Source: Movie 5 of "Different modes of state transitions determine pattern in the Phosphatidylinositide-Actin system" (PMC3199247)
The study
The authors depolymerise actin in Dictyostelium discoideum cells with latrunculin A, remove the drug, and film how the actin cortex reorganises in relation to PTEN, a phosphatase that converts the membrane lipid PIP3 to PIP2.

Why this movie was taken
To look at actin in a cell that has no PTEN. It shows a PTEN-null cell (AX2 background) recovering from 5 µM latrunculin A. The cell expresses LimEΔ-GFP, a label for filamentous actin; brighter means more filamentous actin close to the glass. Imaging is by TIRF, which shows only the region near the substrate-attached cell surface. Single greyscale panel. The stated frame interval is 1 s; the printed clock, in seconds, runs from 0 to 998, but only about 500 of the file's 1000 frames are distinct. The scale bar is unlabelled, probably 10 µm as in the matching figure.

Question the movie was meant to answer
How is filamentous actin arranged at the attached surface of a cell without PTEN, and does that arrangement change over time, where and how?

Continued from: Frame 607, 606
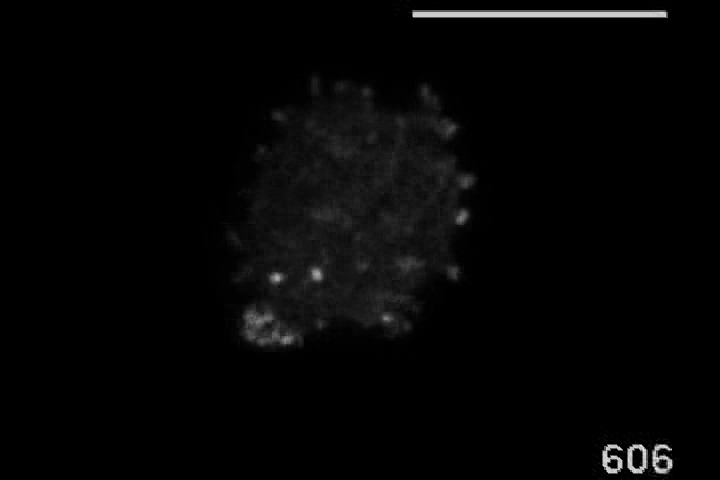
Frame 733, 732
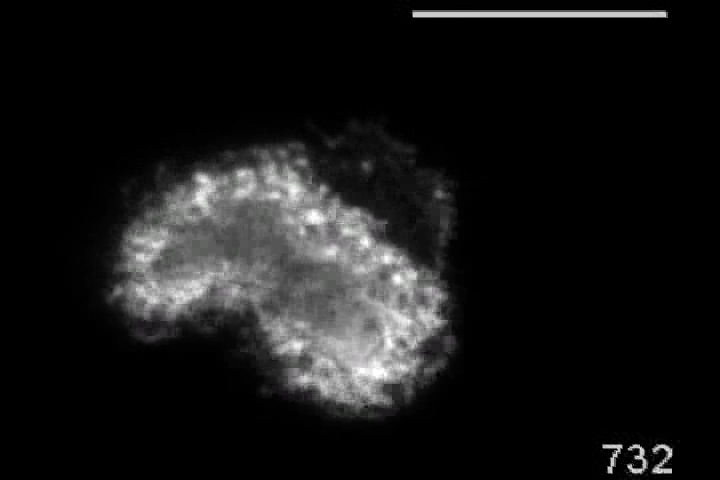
The cell has restarted a full actin domain from the lower left patch, which ignites and spreads as a ring-edged territory. LimEΔ-GFP expands from 2.4 µm across to about 4.5 µm by 628 s, 6 µm by 648 s and 10 µm by 668 s, well beyond the old margin, so assembly is probably driving protrusion. Its inner border also advances roughly 5 µm into the sparse cortex over the whole interval.

From 648 s a dense rim surrounds a looser interior, and by 732 s the rim encloses an elongated dim centre. That centre remains denser than the sparse cortex, so actin there is thinned, not cleared. Self-reinforcing Arp2/3 assembly at the border with delayed inhibition behind it could produce this; PIP3 may fill the interior, as in wild-type waves.

The lower left margin indents by 690 s, briefly leaving faint cortex before contact is lost. Foci remain numerous until 668 s, arguing against simple competition for actin.

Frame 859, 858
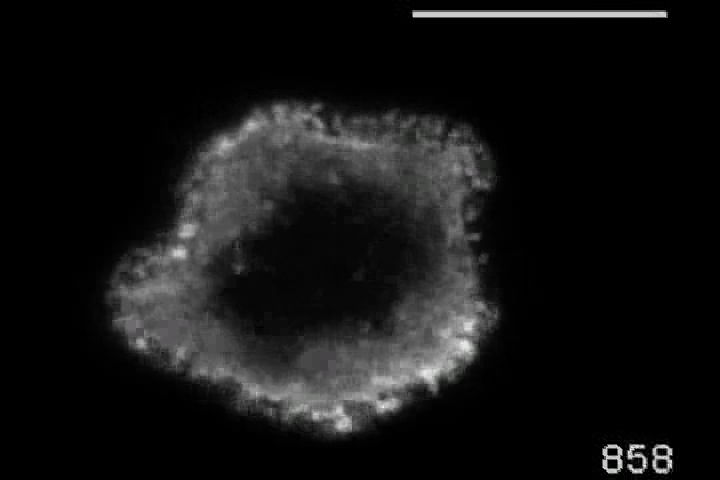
The cell's actin domain overruns the last sparse cortex, reaches the whole margin, then clears from the inside. LimEΔ-GFP's dense rim advances at roughly 0.05 µm/s and closes the remaining 3 µm or so by about 774–786 s, while the sparse margin withdraws slightly to meet it. The lower left indentation refills. The contact area spreads to about 16 by 13 µm by 796 s, so margin assembly is probably driving protrusion.

With no sparse cortex left ahead of it, the clumpy rim gives way to a smoother, dimmer band by 816 s, except for a thin ruffled fringe and some bright marginal foci. Meanwhile the thinned centre keeps losing actin, ending as a nearly empty area of about 9 by 6 µm. Its inner border is graded, without a dense front, suggesting progressive disassembly rather than an outward-travelling wave.

Foci at 816 s show the centre was then still attached; its later near-emptiness could include some lifting. This repeats the centre-first clearing near 336 s, supporting delayed inhibition that operates without PTEN, perhaps with other phosphatases removing PIP3.

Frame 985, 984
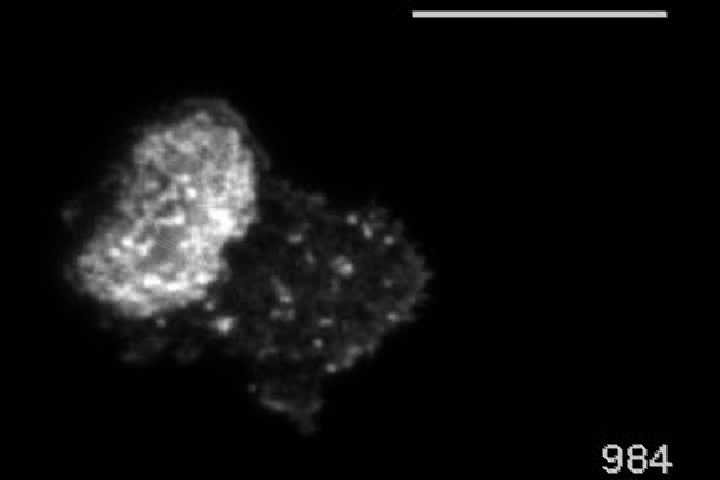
The cell reignites assembly along its margin, sends a front inward, then breaks it into two domains, of which only one survives. By 880 s LimEΔ-GFP marks a dense rim about 1 µm wide where there had been only a thin fringe. By 900 s parts of this rim lie about 2 µm farther inward, with looser actin or faint cortex behind them. Along the lower side the margin stays attached, so this is probably a travelling front; at the top some margin retraction adds to it. It repeats the re-entry seen at 356–388 s, and the smooth band shrinks from both sides. The lower left stretch of the rim fades by 906 s, opening the front.

By 920 s the front has split into two arcs around loose interiors. The right domain collapses to about 3 µm by 942 s and is gone between 952 and 964 s. The left one persists, expanding from about 7 by 4 to 9 by 5 µm after 942 s, mainly by protruding outward. Faint meshwork and foci return to the centre, so sparse cortex recovers or reattaches. Refractory cortex re-exciting could explain the cycle, without PTEN.

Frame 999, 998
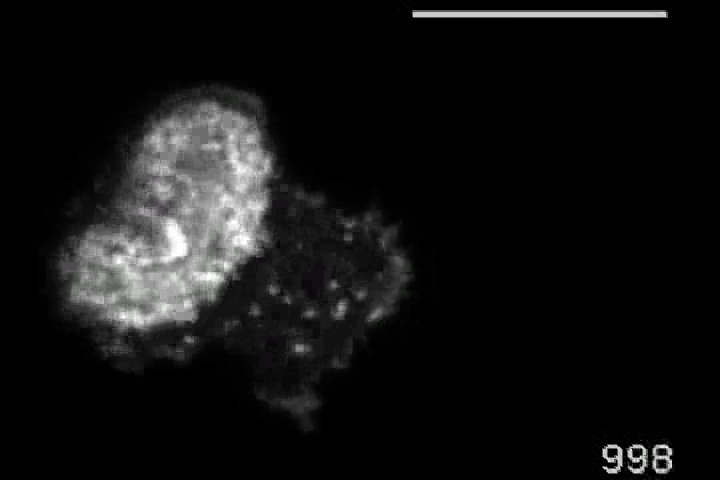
The cell's surviving domain keeps spreading and builds a second, smaller front inside itself. Its border fills the notch facing the sparse cortex, gaining about 1.3 µm there and about 0.6 µm elsewhere, while its outer side protrudes. The opposite, sparse margin withdraws up to 0.8 µm, so the domain probably acts as a leading region. Foci there still turn over.

Within the domain, LimEΔ-GFP spots merge into a dense patch by 986 s. The patch moves inward about 1.7 µm by 998 s, roughly 0.14 µm/s and close to the speed of the fronts that swept in from the margin. It becomes a crescent with thinned actin behind it, opening toward the outer margin. This resembles the arc that arose inside the upper domain at 206–240 s, so it is a recurring event. It could be a wave igniting in recovering network, although an endocytic cup or local lifting of the membrane could look similar.

As the movie ends, dense domains have formed, spread, split and cleared repeatedly without PTEN. PTEN is therefore not required for this dynamic patterning, though which inhibitor ends each phase remains unknown.

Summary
In this PTEN-null cell, the attached cortex switches between a dense, clumpy filamentous-actin network and a sparse meshwork with short-lived foci. The LimEΔ-GFP domain present at 0 s collapses by 48 s and regrows by 126 s. It splits (about 168 s), re-fuses and clears from inside (252–336 s). A dense rim then reignites at the margin and moves inward (about 350–390 s) before the last patches fade, almost gone by 420 s.

The cortex stays sparse until about 600 s. Foci rise and fade almost in place, many within 10–15 s, and several marginal patches fail. One lower left patch then consolidates at 606 s and grows into a ring-edged domain. It covers the contact area by about 796 s and clears from the centre by 858 s. A marginal rim again moves inward by 900 s and splits, and one domain survives to 998 s.

Self-reinforcing Arp2/3 assembly followed by delayed inhibition could explain these cycles. Dense domains often coincide with spreading margins, so they probably drive protrusion.

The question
For this cell, the movie answers clearly: filamentous actin forms dense domains with sharp borders against sparse cortex (0, 998 s), and the arrangement changes repeatedly. A domain ignites at the margin (604–668 s) and its rim advances at roughly 0.05 µm/s (to 774 s). Domains also clear from the centre (336, 858 s), re-enter from the margin at up to about 0.12 µm/s (360–388, 884–904 s), split (168, 920 s) and vanish entirely (466, 482 s). PTEN is therefore not required for this patterning. A companion movie of a second PTEN-null cell also shows marginal ignition, a ring-edged domain and a clearing centre.

It answers only partly what PTEN normally contributes. Neither PIP3 nor PIP2 is labelled, and there is no matched wild-type measurement. In a companion movie of a cell with labelled PTEN, PTEN-rich sparse cortex enters mostly from one side. Waves in PTEN-deficient cells have been described as expanding without reversing (PMC3669376). The inward fronts here begin anew at the margin after clearing, so they need not be reversals. TIRF can also confuse actin loss with lifting, although persisting meshwork and foci often argue against lifting.

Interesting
1. Marginal patches 2–3 µm long fail (516–592 s), yet one of about the same size at 606 s becomes a domain. Patch size alone therefore does not decide ignition; recovery of the cortex or the local signalling state may. Confidence is moderate that size is not enough, low on the cause, from one success. Local optogenetic Ras activation over areas of different size, at different times after collapse, could separate these.

2. Twice, dense actin clears from the inside outward (252–336 s, 774–858 s), and each time a rim then reignites at the margin and runs inward before breaking into patches. The sequence suggests cortex passing through inhibition and recovery. An accumulating inhibitor, local Arp2/3 depletion or other phosphatases removing PIP3 could be responsible. I am fairly sure of the pattern, but not of the cause. A PIP3 sensor beside LimEΔ, with loss of candidate phosphatases or coronin, would test it; a membrane marker would check for lifting.

3. Twice, a crescent-shaped front arises inside an existing domain (206–240 s, 986–998 s). The first leaves thinned actin exactly where the clearing hole opens by 272 s, so such fronts may start centre clearing. An endocytic cup is equally possible. Confidence is low on identity. Longer imaging with fluid-phase dye and 3D sections could distinguish them.

